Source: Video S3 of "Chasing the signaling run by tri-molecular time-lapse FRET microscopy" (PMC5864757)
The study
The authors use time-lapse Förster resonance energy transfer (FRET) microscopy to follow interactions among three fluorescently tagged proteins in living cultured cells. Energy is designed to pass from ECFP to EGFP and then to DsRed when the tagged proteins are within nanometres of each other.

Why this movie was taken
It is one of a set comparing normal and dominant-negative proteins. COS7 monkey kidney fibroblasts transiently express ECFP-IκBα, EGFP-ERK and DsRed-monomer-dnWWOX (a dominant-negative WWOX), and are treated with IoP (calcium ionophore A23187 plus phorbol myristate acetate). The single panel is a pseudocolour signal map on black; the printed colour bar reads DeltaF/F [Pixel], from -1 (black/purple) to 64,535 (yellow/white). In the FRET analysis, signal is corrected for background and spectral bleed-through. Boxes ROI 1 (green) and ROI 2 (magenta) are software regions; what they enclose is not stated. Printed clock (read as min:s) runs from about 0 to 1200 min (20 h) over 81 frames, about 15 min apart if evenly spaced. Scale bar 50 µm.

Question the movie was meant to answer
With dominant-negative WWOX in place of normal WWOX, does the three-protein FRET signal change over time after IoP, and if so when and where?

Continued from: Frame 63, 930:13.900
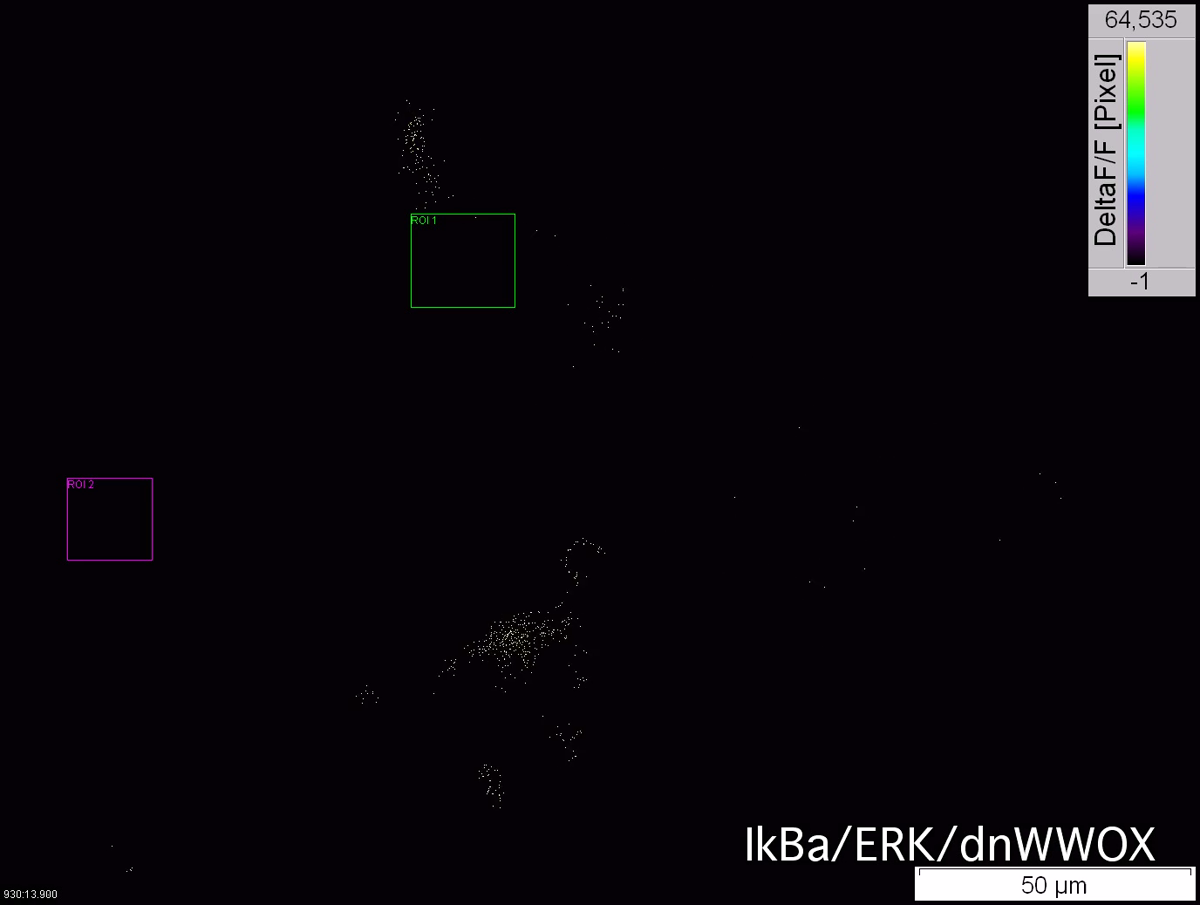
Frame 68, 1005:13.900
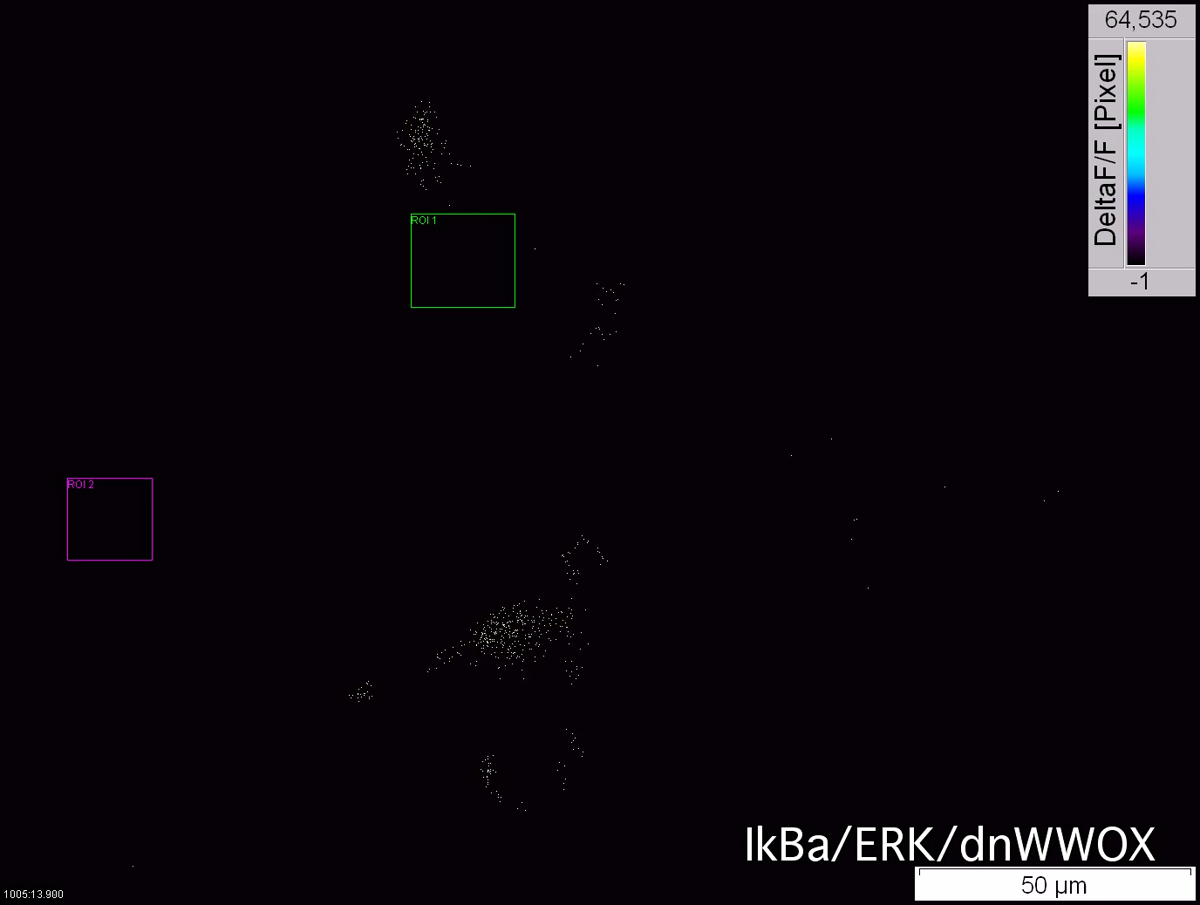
The COS7 cell below the arc has reached another plateau: its dense region holds the three-protein FRET signal gained by 930 min, with only flicker in amount and a core that shifts by a few micrometres. At 16.75 h this favours a lasting state of the cell, such as high tagged-protein levels or a thick perinuclear zone, perhaps with stable IκBα-ERK-dnWWOX contacts, over a fresh response to IoP.

The periphery is less steady. The lower outlying patch thins by 975 min and only partly recovers, while its neighbour stretches into a loose streak. At 1005 min the two bracket an empty centre about 15 µm across, possibly the margin of another cell or cell part, but one frame cannot establish that.

The uppermost cell looks more compact at 1005 min, with its sparse tail toward ROI 1 about 3 µm shorter. A cell drawing in that side could concentrate its protein without new binding, but so few tail points could also simply be missing from this frame. The arc thins and returns, the broad scatter stays minimal, and both measured regions remain empty.

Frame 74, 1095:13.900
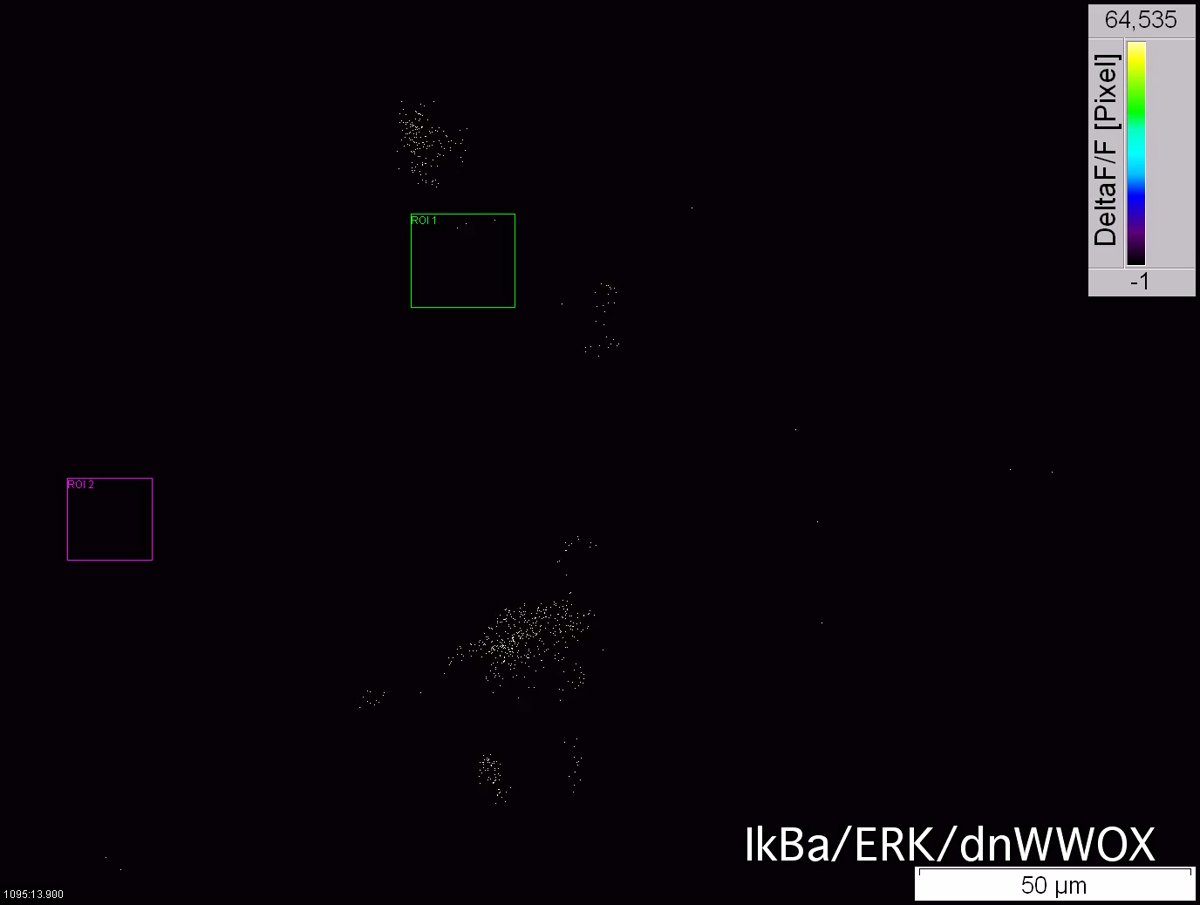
The COS7 cell below the arc widens its three-protein FRET signal rather than simply holding its plateau. Its core is about as rich at 1095 min as at 1005 min, but the formerly sparse side toward the arc roughly doubles and the total rises by about a quarter, turning a dense core with a loose edge into a broader band. Since the core gives up nothing, tagged protein moving out of it is a poor explanation. The cell may be spreading or thickening at that side, or gaining tagged protein or IκBα-ERK-dnWWOX contacts there.

The path is uneven: the signal jumps at 1020 min, thins around 1050 to 1065 min and recovers. The uppermost cell swings with it, gaining about half by 1035 min and losing that by 1065 min, so focus or brightness may again contribute. Its tail toward ROI 1 is back by 1020 min, so the shortening at 1005 min was brief.

The lower outlying patch becomes compact by 1050 min, while the opposite patch weakens after 1020 min. The two sides of the empty centre persist, but the points closing its base do not, so a continuous cell margin remains unproven.

The arc is sparser, the broad scatter minimal, and both measured regions essentially empty: past 18 h, dnWWOX cells still show only local signal.

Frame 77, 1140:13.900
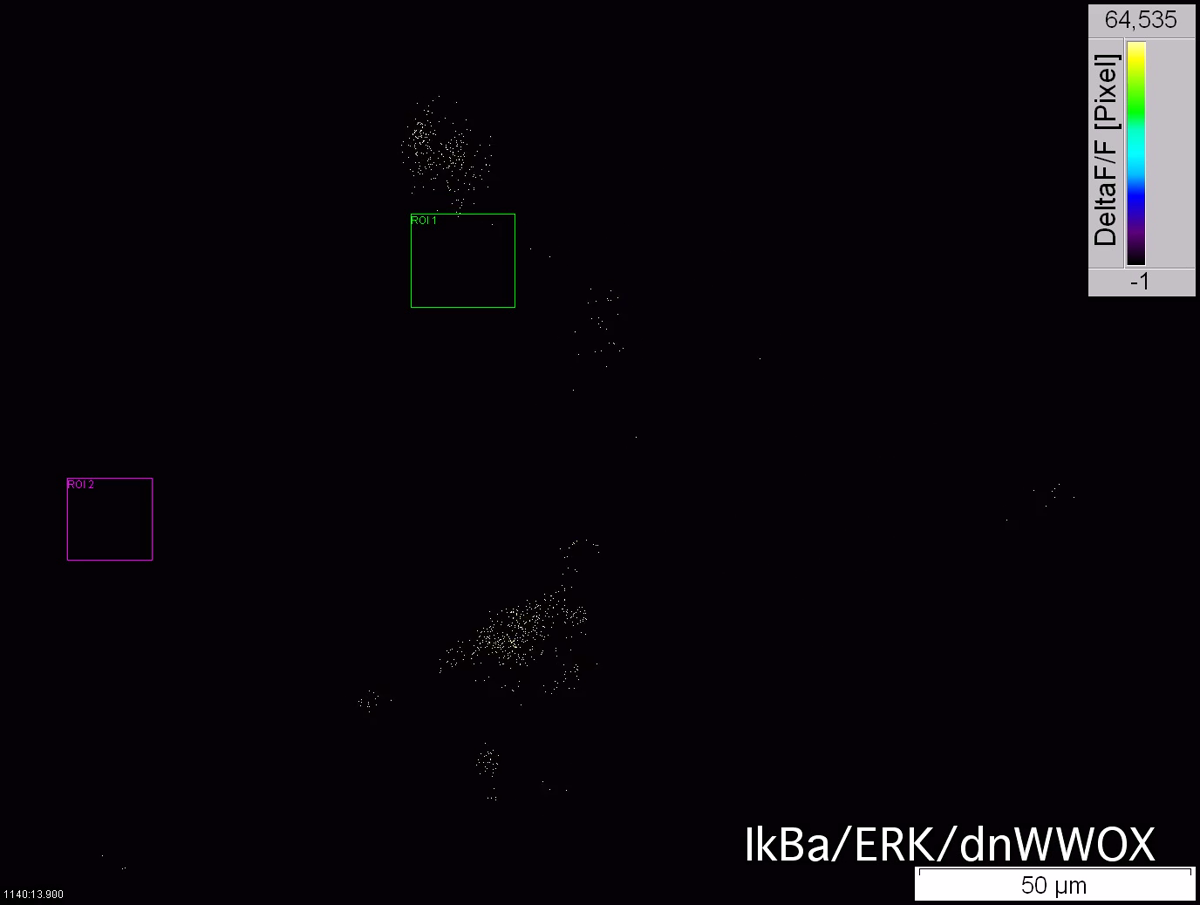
The uppermost COS7 cell changes most: it gains about half as much three-protein FRET signal again, and nearly all of the gain is on one side. The zone opposite the middle of ROI 1, which carried the signal here in the first five hours and was almost empty by 10 h, fills about sixfold from 1095 to 1140 min and holds a second dense area about 6 µm from the first. The original dense side keeps its signal. A cell re-spreading over this zone, or a neighbour returning to it, could produce the change, as could new local IκBα-ERK-dnWWOX contacts. Tagged protein simply moving across from the dense side fits less well, since that side does not empty. Only a few scattered points touch ROI 1, and not in every frame.

The cell below the arc stays on its plateau, so a general brightness rise is unlikely. Its lower outlying patch thins from 1125 min and the opposite patch nearly disappears, weakening the idea that they mark one cell's margin. The arc persists. Both measured regions stay essentially empty at 19 h.

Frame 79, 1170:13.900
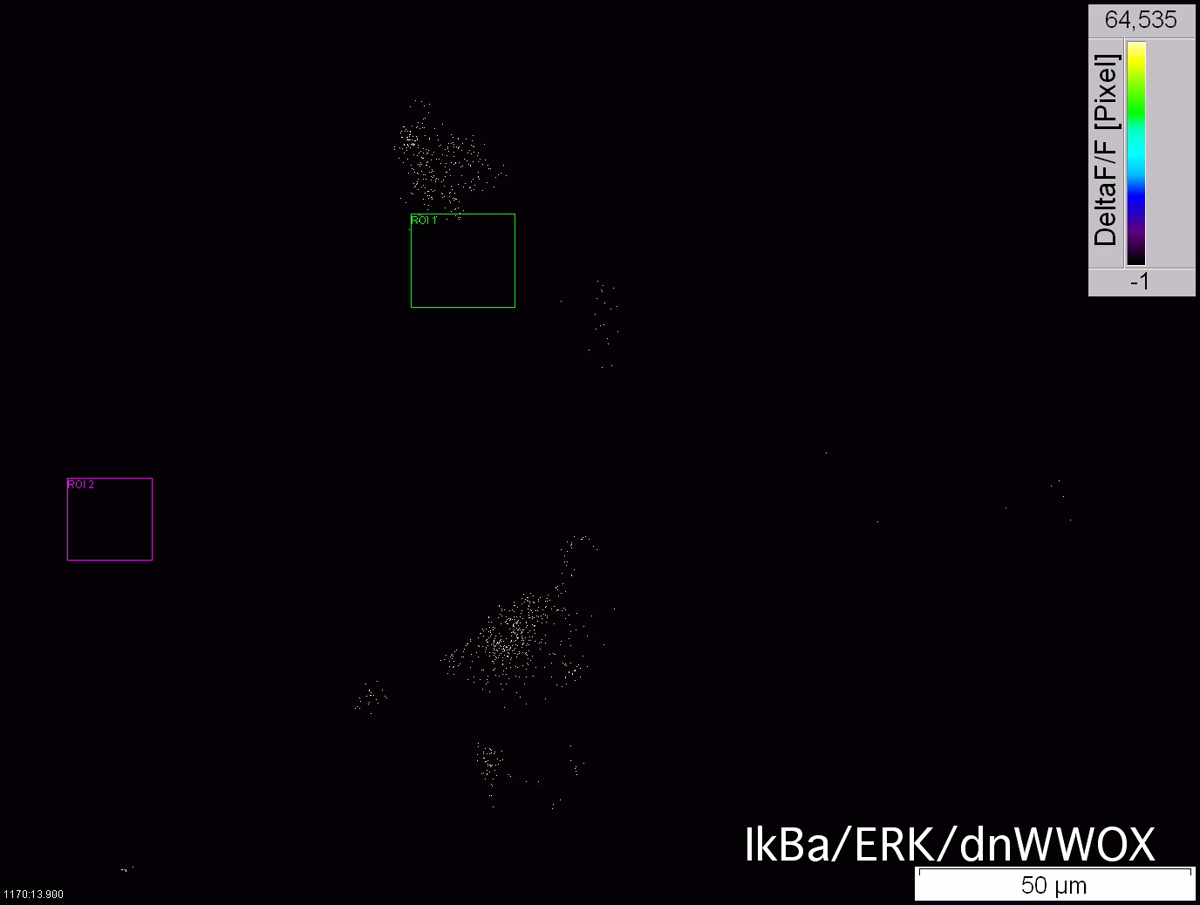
The uppermost COS7 cell keeps extending its three-protein FRET signal toward ROI 1, while the total rises a little further, by about a sixth. The second dense area seen at 1140 min persists in place, though less sharply: it is still more than twice as dense as its surroundings at 1155 and 1170 min, so it was not a one-frame accident. The dense spot on the far side also remains, dimming by 1170 min. A few points now cross the edge of ROI 1 in both later frames. A cell re-spreading and carrying its tagged protein along would fit the advancing edge. It need not explain the extra signal, which could reflect thicker cytoplasm, more tagged protein or local IκBα-ERK-dnWWOX contacts.

The cell below the arc holds its plateau with a stable dense core and only small changes at its looser side. Its lower outlying patch is fuller again at 1170 min and a few opposite points return, so their earlier thinning was flicker. The arc persists, and the cell beside ROI 1 stays sparse. ROI 2 is empty and ROI 1 nearly so: at 19.5 h, still no general rise.

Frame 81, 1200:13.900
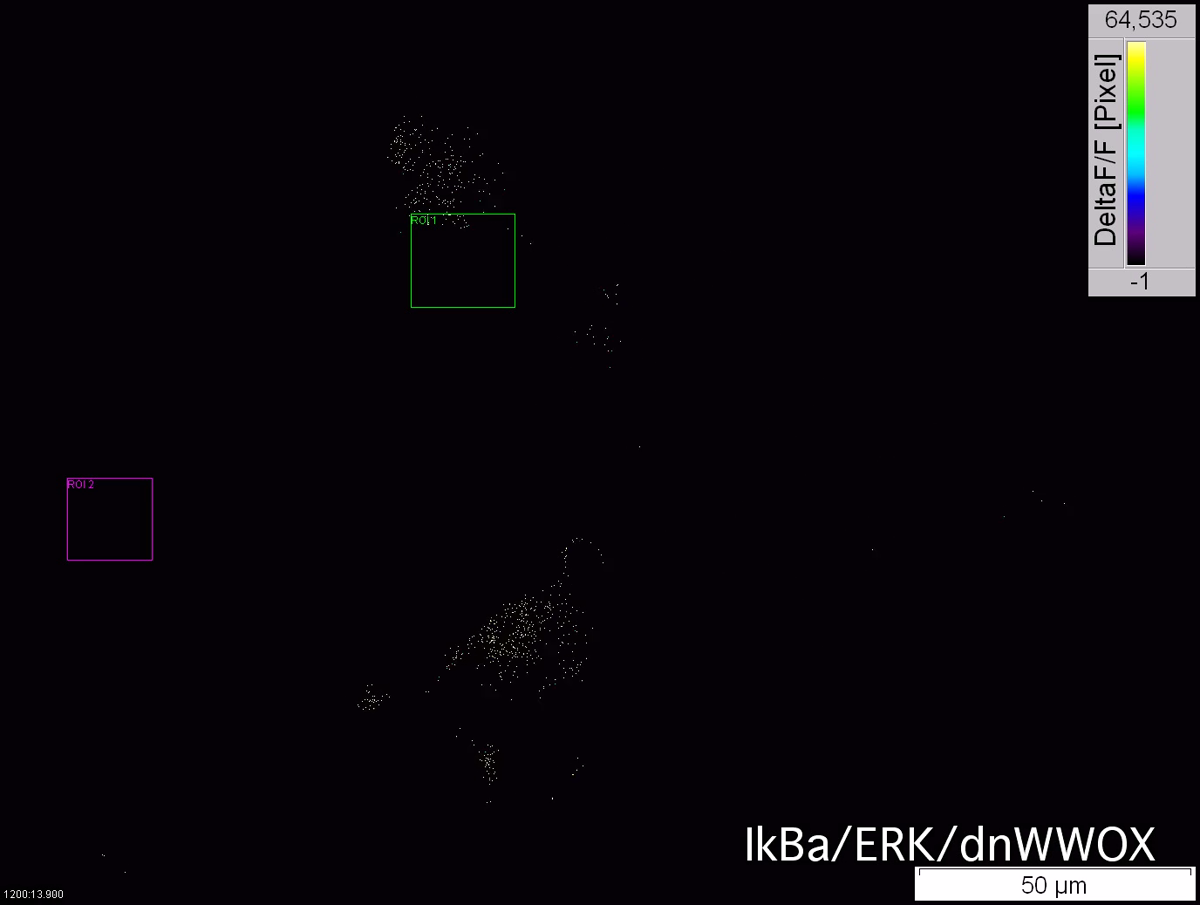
The uppermost COS7 cell continues to shift its three-protein FRET signal toward ROI 1: its centre moves about 2 µm that way and its farthest points draw back by up to 3 µm, while the few points inside the region's border roughly double. Its two dense areas also thin into a more even field, so neither was a lasting site of IκBα-ERK-dnWWOX association. Signal leaving one side as it enters the other, without a rise in total, fits a cell moving or re-spreading, so ROI 1's slight gain probably reflects the cell's arrival.

The cell below the arc reaches its highest signal at 1185 min, then loses about a fifth at 1200 min and looks looser in its core. The uppermost cell, the cell beside ROI 1 and the scatter fall in the same frame, so this last drop may be a shared focus or brightness change. A few points now trail from its tapered side toward the patch beyond, in both later frames, perhaps along a thin process. This modestly revives the idea that this patch belongs to the same cell.

ROI 2 remains empty. Over 20 h, dnWWOX cells show local, cell-specific changes but no general rise. Without the separate protein signals and a matched normal-WWOX comparison, this cannot show that dnWWOX blocked the complex.

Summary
IκBα holds NF-κB in the cytoplasm, ERK ends the Raf-MEK cascade, and WWOX is an adaptor: its first WW domain binds ERK, and an IκBα/WWOX/ERK pathway responds to ionophore plus phorbol ester in leukaemic T cells (PMC8304785). The map should report the proteins' nanometre-scale contact, here with dnWWOX replacing normal WWOX.

COS7 cells show no signal in the first three frames (0 to 30 min), probably the baseline, then sparse clusters at 45 min. Signal dips across cells at 270 and 330 min, probably through focus or brightness. From about 450 min the cells diverge. The cell below the arc steps up about fourfold at 510 min, climbs again to 720 min and after 870 min, then broadens more slowly to a maximum at 1185 min. Outlying patches appear near it from 750 min. Meanwhile the broad scatter falls to a few points and the cell beside ROI 1 becomes sparse. The uppermost signal leaves its first site by 600 min, grows beside it from about 660 min, and from 1125 min refills the first site, entering ROI 1's edge by 1155 min. ROI 2 stays empty.

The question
Partly. The mapped signal does change after IoP with dnWWOX: it appears at 45 min, then grows over hours in the cell below the arc (compare 450, 825 and 1095 min) and, less steadily, in the uppermost cell (compare 600, 1005 and 1170 min). Other cells lose signal, and ROI 2 never responds, though it may hold no transfected cell. ROI 1 gains only edge points as the uppermost cell's signal reaches it. The answer is therefore a local, late, cell-specific change, with no general rise.

The 45 min onset should not be read as a response time, because the normal-WWOX companion movie also steps up at its fourth frame. That movie shows dense, continuous bands inside its measured regions, against scattered points here, which is consistent with a weaker complex. The two films show different cells and unknown protein levels, so this is only suggestive. The dnERK companion is blank, but its scale bar prints the same value at both ends, so its blankness cannot be interpreted. Without separate protein channels and an untreated control, the movie cannot establish that the change is binding, that IoP caused it, or that dnWWOX weakened it.

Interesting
First, cells given the same stimulus diverge: the cell below the arc gains signal from 510 min onward while the broad scatter fades. Different plasmid doses or cell states could explain this. A map scaled to an early baseline could also favour places that were dark at the start and that a cell later spreads into. The divergence is clear, its cause uncertain. Measuring all three protein levels per cell alongside donor lifetime (FLIM) would test it.

Second, the arc keeps its place around an empty centre for 20 h, though it becomes sparser. It could be cytoplasm beside a nucleus that excludes the complex, or simply where tagged protein is concentrated. I am fairly sure of its persistence but not its identity; nuclear and membrane markers plus a non-binding mutant would help.

Third, the uppermost signal occupies two sites about 9 µm apart: one in the first five hours, the other from 10 h, and both after 1125 min, when the first refills without the second emptying. One cell moving away and re-spreading, or two neighbours, could do this. Likewise, outlying patches more than 20 µm from the lower cell's core may be its processes or other cells. My confidence is moderate for the two sites and low for the patches. Brightfield or membrane imaging, with regions that follow each cell, would test this.

